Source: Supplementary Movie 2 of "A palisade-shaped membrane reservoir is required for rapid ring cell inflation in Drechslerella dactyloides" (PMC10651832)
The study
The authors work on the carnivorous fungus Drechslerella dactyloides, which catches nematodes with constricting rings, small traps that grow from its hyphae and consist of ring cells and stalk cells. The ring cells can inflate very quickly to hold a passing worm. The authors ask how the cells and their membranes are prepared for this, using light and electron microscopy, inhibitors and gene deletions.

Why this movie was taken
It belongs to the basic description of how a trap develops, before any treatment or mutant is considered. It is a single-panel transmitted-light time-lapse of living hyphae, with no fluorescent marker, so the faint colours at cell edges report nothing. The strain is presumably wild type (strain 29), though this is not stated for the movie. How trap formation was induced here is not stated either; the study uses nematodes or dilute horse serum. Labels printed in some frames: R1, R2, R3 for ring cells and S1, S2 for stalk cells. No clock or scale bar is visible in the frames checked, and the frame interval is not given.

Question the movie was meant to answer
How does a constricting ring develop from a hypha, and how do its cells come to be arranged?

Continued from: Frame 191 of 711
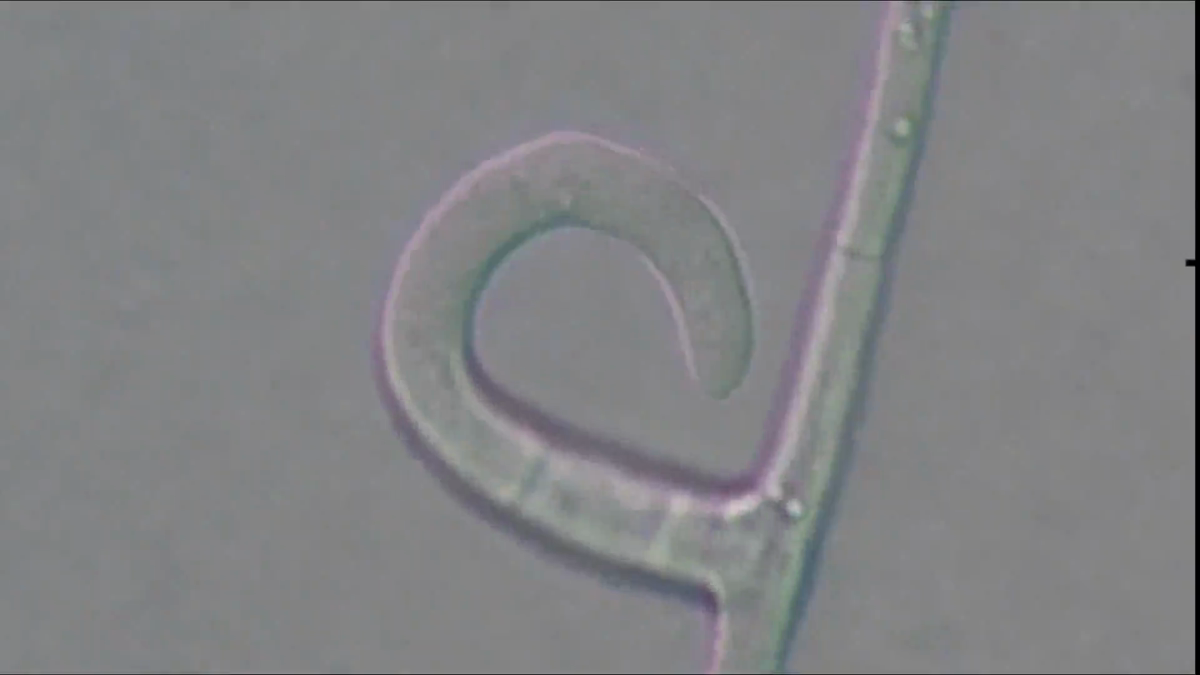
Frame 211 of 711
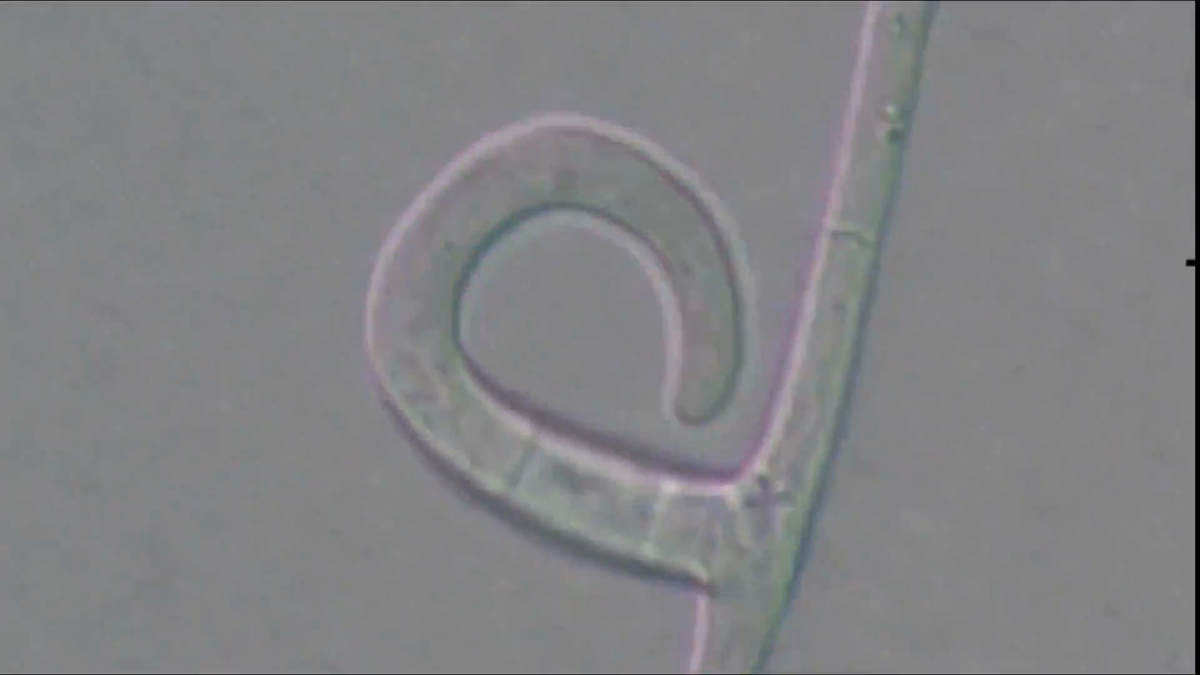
The trap's apex is carrying the ring toward closure, while the two new cross-walls hold their places in the basal arm. Measured from the junction, the tip gains a little over two-fifths of a branch width in small steps, and only about half a width now separates it from the arm. The older arc stays largely fixed, so extension remains apical. The tip has curved back toward the stalk side, heading for the arm near the basal septum. The end is still a smooth dome, and no outgrowth rises from the stalk to meet it.

The distal line keeps its spacing from the basal one and reappears through several focus changes, which confirms it as a septum. The compartment between them is therefore a stable, probable stalk cell, laid down before the loop closes. The arc beyond still shows no cross-wall.

Near the junction, granules shift within the cytoplasm, while faint streaks just inside the base are probably vacuole borders rather than further septa.

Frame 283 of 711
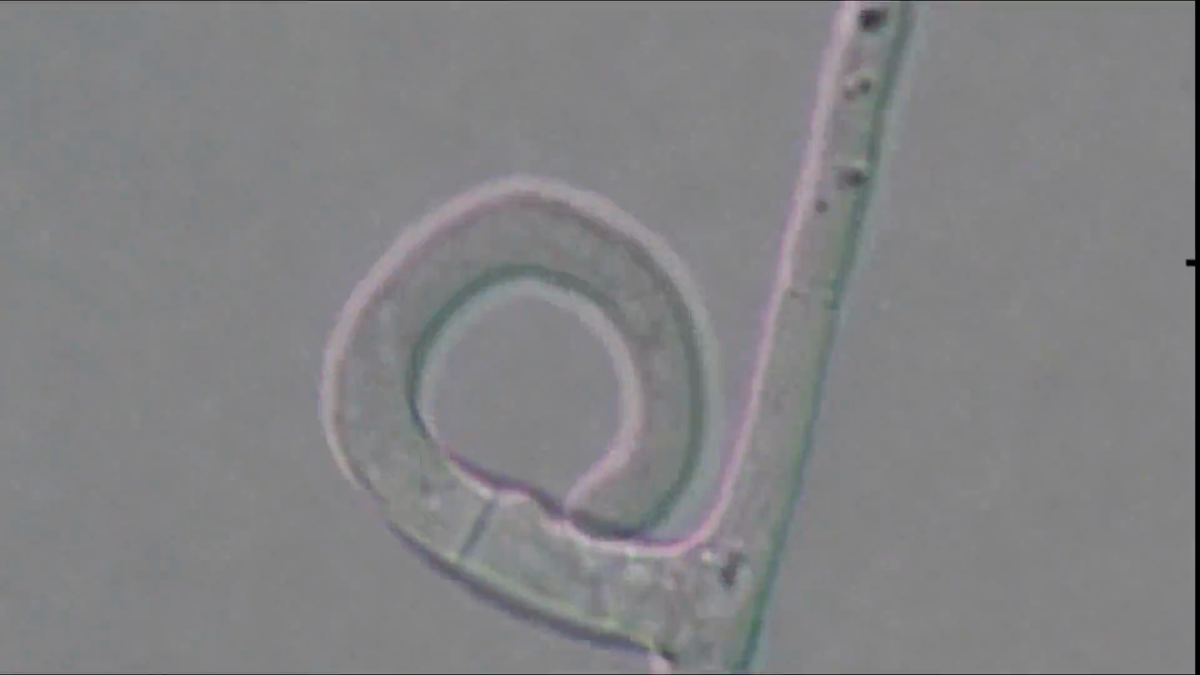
The trap's apex has reached the stalk side, and the stalk is now putting out a small bud that probably will join it. The tip first closed the remaining gap, appearing to touch the inner wall of the basal arm about midway through the interval. It then crept along the wall toward the distal septum by roughly a third to half a branch width, its leading inner corner becoming pointed. Growth therefore continued after apparent contact, with the apex still turning inward.

Only late in the interval does a low bulge rise between the distal septum and the tip, on the probable stalk cell's inner wall. Pressure from the tip would more likely dent this wall, so local wall loosening and turgor-driven outgrowth fit better. A contact or diffusible signal might trigger it. Adhesion or fusion is not shown, since the outlines merely meet in projection.

The distal septum persists; the basal one is obscured as granules and vacuole-like bodies crowd the base. The arc still shows no cross-wall.

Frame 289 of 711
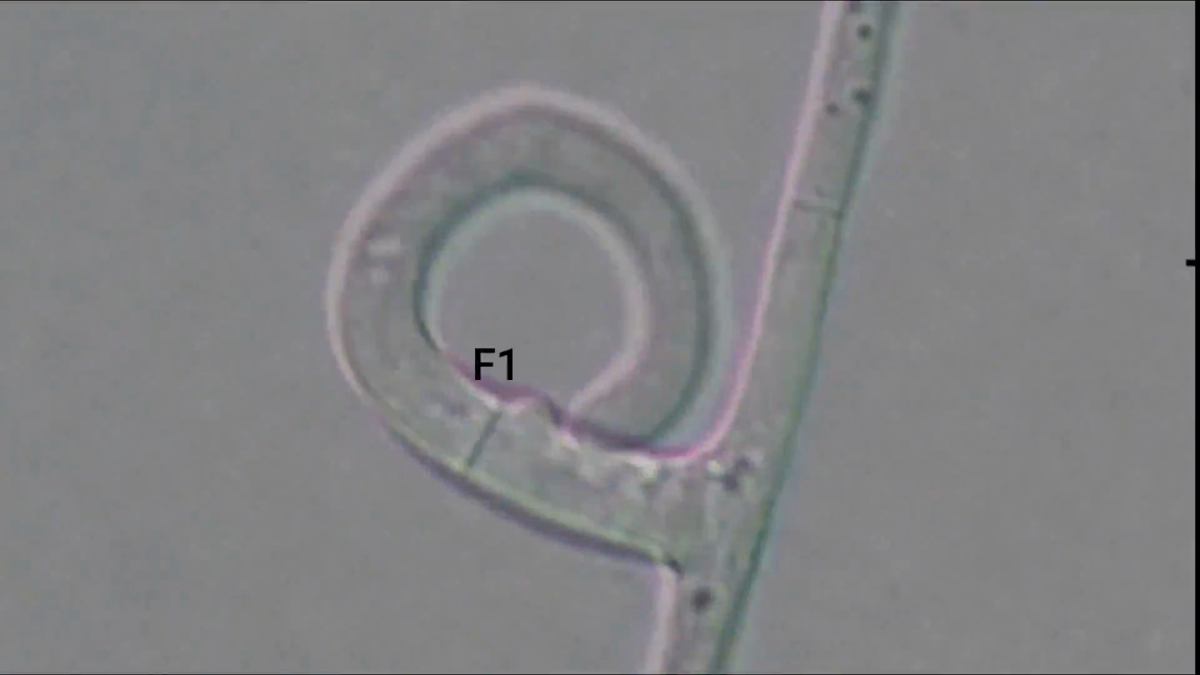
The stalk's bud persists and becomes slightly more prominent, while the trap's apex stays against the stalk wall with no clear further advance. Once the drift of the whole hypha is discounted, the bulge just basal to the distal septum keeps its place and develops a rounder crest, with a sharper notch separating it from the tip's pointed inner corner. It survives a focus change, so it is a real outgrowth, probably still driven by turgor where the stalk wall has softened. The authors now mark this site F1; the label's meaning is not given, but it may refer to fusion. The notch suggests that bud and tip have not yet merged.

Pale and dark bodies lie along the stalk cell's inner wall near the contact, probably vacuoles or lipid droplets. They were already present there, so recruitment is not shown. The distal septum and the parent's septum are both sharp, yet no cross-wall appears in the arc, so the ring portion still seems undivided.

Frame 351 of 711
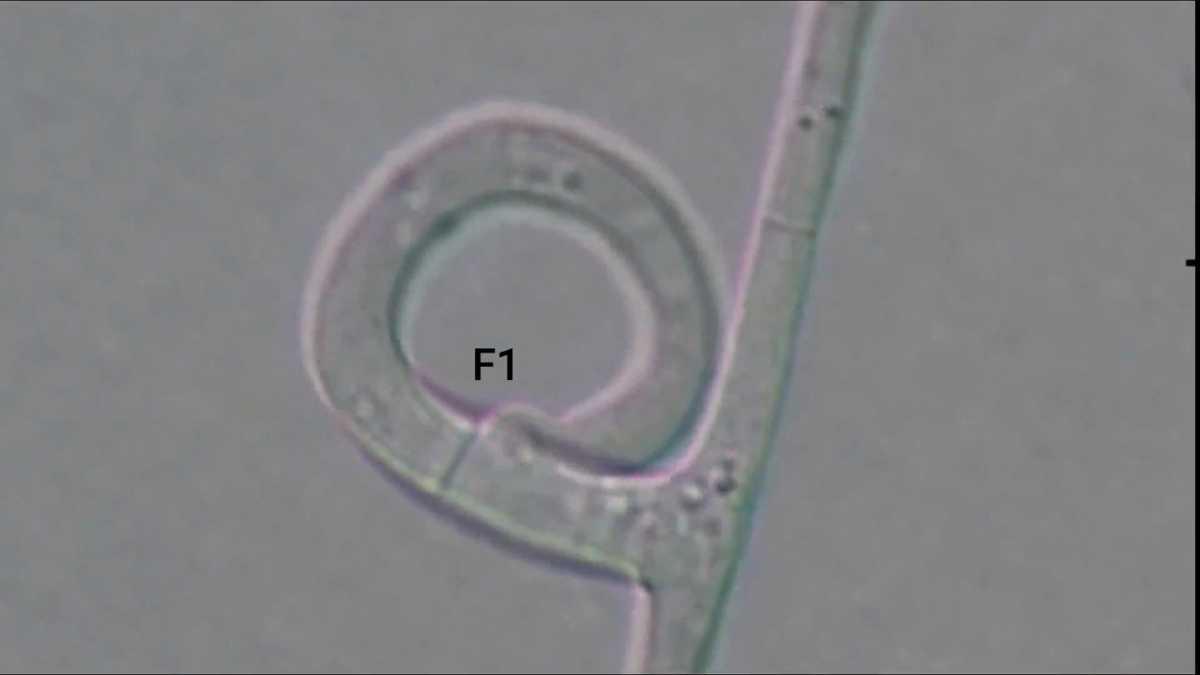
The stalk cell's bud and the trap's apex are becoming more closely joined, so the ring is probably moving from contact toward union. The bud first swells into a rounder dome just basal to the distal septum. The notch beside the tip then becomes shallower, until bud and tip share an almost continuous inner outline. This fits two growing walls pressing and perhaps adhering, but a dark boundary persists beneath the tip, so open cytoplasmic fusion is not shown.

The distal arc has also bowed toward the parent hypha by roughly a quarter of a branch width, nearly closing the gap there and slightly widening the lumen. The crown and the tip's inner corner nearly hold their places relative to the septum. Continued wall expansion behind a tip that can no longer advance would produce this.

In the arc, dark bodies appear on facing walls, the inner one by about frame 315 and the outer one later. They hold their places while other granules move, so they are probably fixed to the wall, perhaps at a future division site. The basal septum reappears faintly at times, supporting a separate stalk cell; the arc shows no convincing cross-wall.

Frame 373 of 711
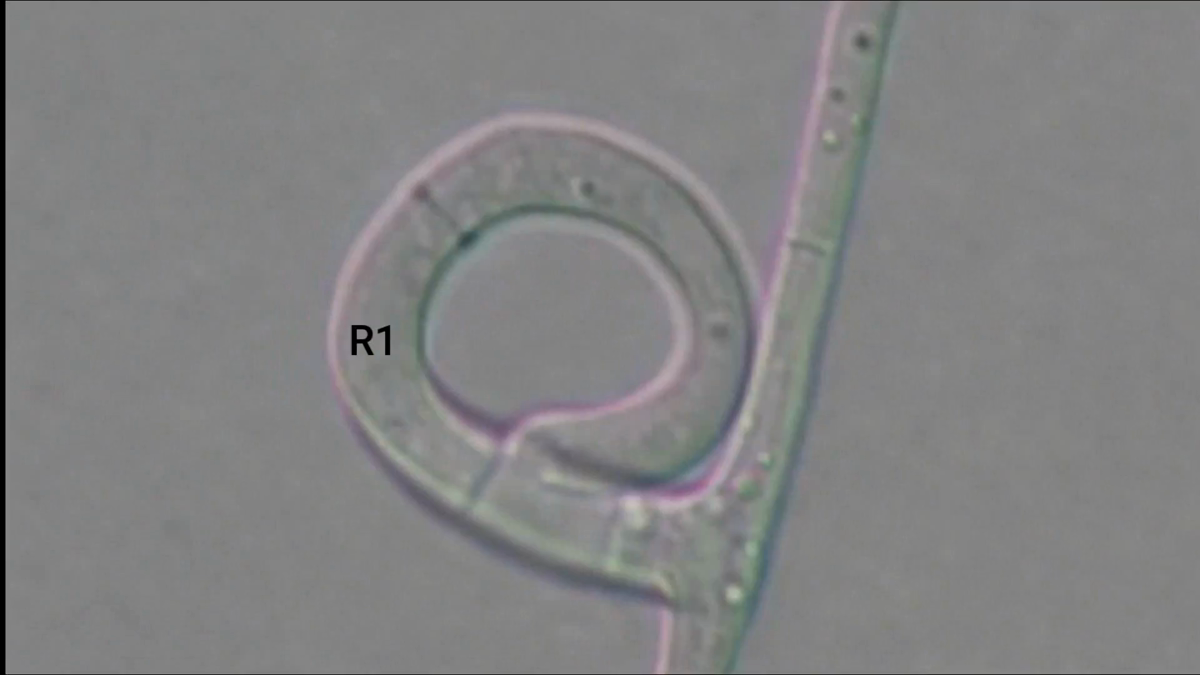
The trap has now cut off its first ring cell, just after the bud and apex smoothed into one outline. The notch between them is lost early in the interval and stays lost through focus changes. The dark boundary under the tip stops short of the distal septum, and no wall is visible across the neck where the bud meets the tip. This fits local wall removal and fusion, but cytoplasmic continuity is not shown.

A thin cross-wall then appears across the arc, faint at first and sharp by the end. With the distal septum it encloses the cell the authors label R1, about a third of the ring. Dark spots at its two ends were already present on opposite walls in the previous frame, so they probably marked the septation site, with wall growing inward from there. Division of the ring therefore follows loop closure, whereas the stalk cell was walled off before it. The longer distal portion remains undivided. Granules cluster briefly in the crown beyond the new septum, then spread; a role in septation is unproven.

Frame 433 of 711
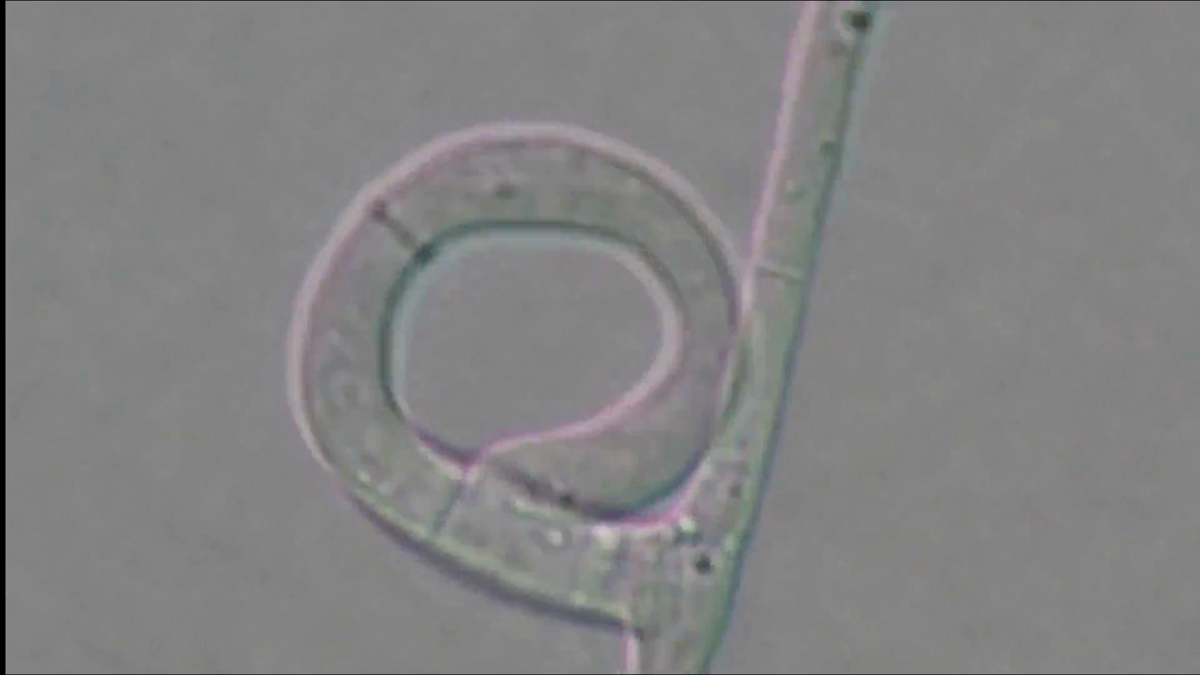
The trap has paused between divisions: the distal two-thirds of the ring remains one compartment, yet it is still enlarging. Relative to the distal stalk septum, the far side of the ring creeps toward and partly over the parent hypha by roughly a quarter of a branch width, and the lumen widens slightly. R1 barely changes length. With its tip blocked, this younger, undivided stretch probably still has extensible wall that yields to turgor.

R1's new septum stays sharp, with a dark body at each end, confirming a lasting partition. Two bodies on facing walls are what a collar around the cell would look like in optical section, so thickened wall at the septum's rim is a reasonable guess. Woronin bodies fit less well, because in most filamentous ascomycetes they are tethered at the septal pore [PMC2690989].

Granules shift through the undivided arc, and late on gather near the tip, while the stalk cell becomes more granular. Between the distal septum and the dark boundary under the tip, a neck about two-fifths of a branch width across stays free of any visible wall through repeated focus changes. This strengthens the case that the stalk's bud and the tip have fused, although nothing is seen to pass through.

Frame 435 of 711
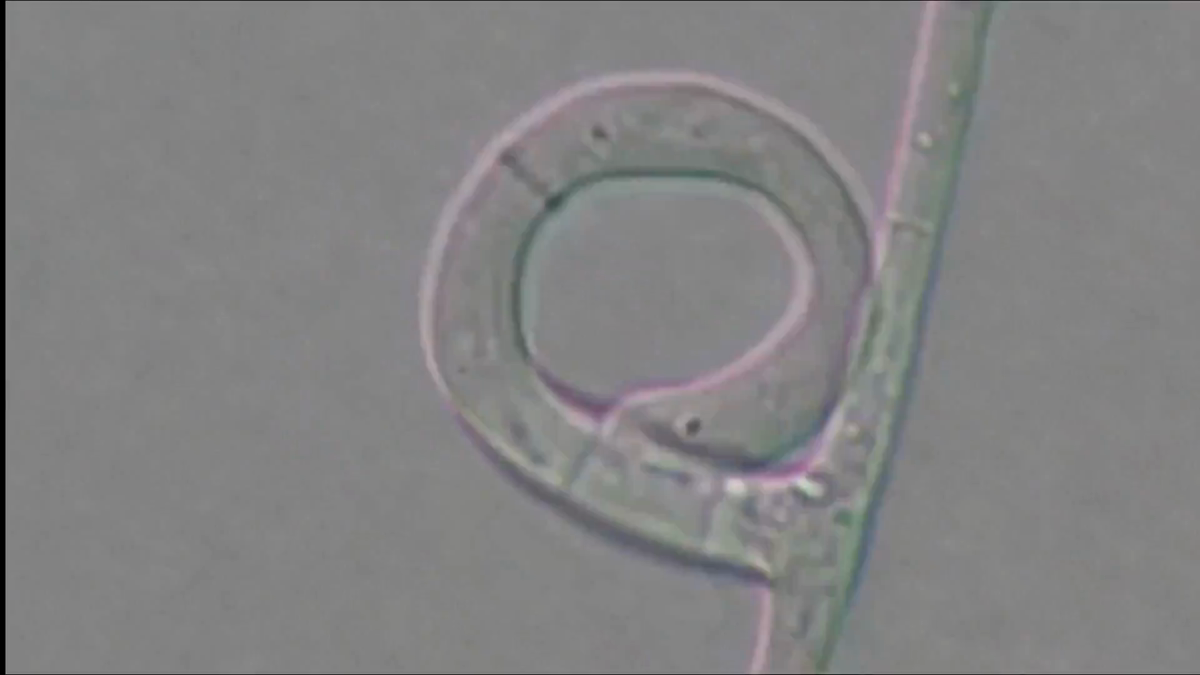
The trap did not measurably grow or divide over this short step. The ring, its septa and the parent hypha all shift together, while the lumen and R1 keep their sizes, so the slow enlargement of the distal compartment is too small to see here.

The cytoplasm is more active. A dark body that lay along the boundary beneath the tip now sits roughly a third of a branch width inside the distal compartment, and another in the crown lies closer to R1's septum. If these are the same bodies, motors or cytoplasmic flow probably moved them, though a focus change could expose different ones. Neither crosses the bud–tip neck.

With this focus, the dark boundary stops slightly short of the distal stalk septum. That fits an open neck but does not prove fusion. A faint line also marks the stalk cell's basal limit, about one and three-quarter branch widths from its distal septum, supporting the earlier reading of a separate stalk cell. No second septum has appeared in the ring.

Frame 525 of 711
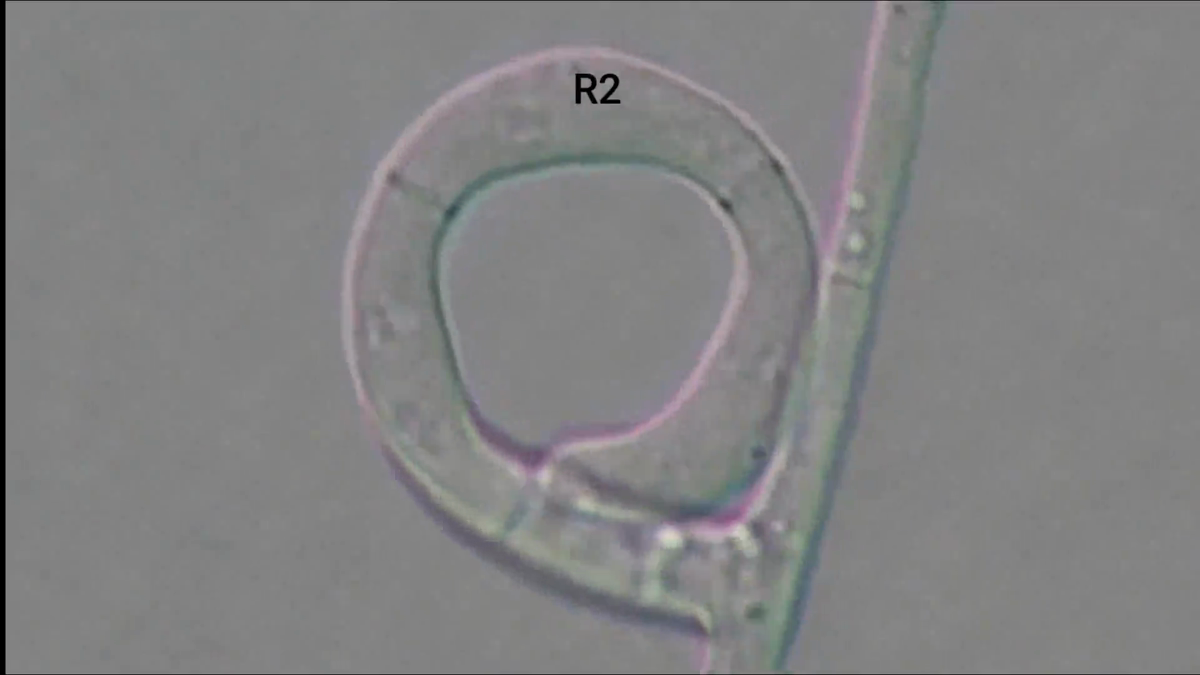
The trap has cut its remaining ring compartment in two, and it is apparently sealing the ring off from the stalk at the same stage. Dark bodies form on facing walls across from R1's septum by about frame 480, well before any line; by the end a faint cross-wall joins them, closing off the cell now labelled R2. The same order accompanied R1's septum, so such bodies probably accompany septum assembly. The terminal compartment, presumably the future R3, remains between this septum and the tip, and the three cells are of roughly similar length.

The neck under the tip stays clear until about frame 500. A thin pale layer then bridges it, from the top of the distal stalk septum to the end of the dark boundary, and it persists through focus changes. This is probably a new wall across the mouth of the fused bud, leaving the bud's outer part with the terminal ring cell and shutting the stalk cell out.

Meanwhile the ring enlarges steadily, its lumen gaining about a third in area and its crown moving away from the stalk by about two-thirds of a branch width, while the stalk cell keeps its length. R1 lengthens too, by at least a tenth, so extensible wall is not confined to the undivided part, as I suggested earlier. Turgor-driven wall expansion probably underlies this slow growth, quite unlike rapid trap inflation.

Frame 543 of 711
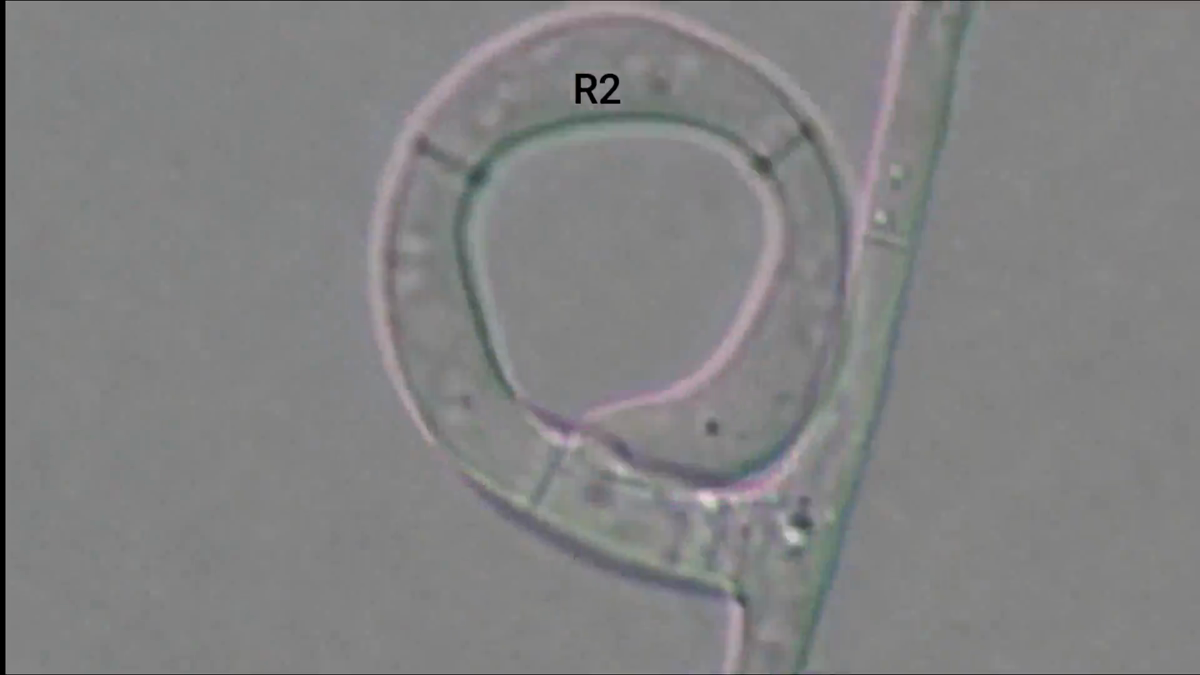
The trap now has a well-established wall between R2 and the terminal ring cell, so the three-cell ring is partitioned. The new septum stays in place while its line strengthens, and it now looks much like R1's older septum, with a dark body at each end. Both septa darken with the last focus change, so the contrast alone does not show further wall deposition, but the matching appearance supports a finished cross-wall. Any ring enlargement is too slight to separate from defocus.

At the stalk, the layer across the bud's mouth persists. In the last frame a dark outline runs almost unbroken from R1's inner wall over this layer and on beneath the terminal cell. Because the neck was clear of any wall before the layer formed, a septum laid down after fusion fits better than a contact wall that had never opened. R1 and the terminal cell still meet at a pinched notch.

The terminal cell's dark body stays near the outer wall, then appears about two-thirds of a branch width away, probably carried by the cytoplasm. Several faint lines at the stalk base leave its septa hard to assign.

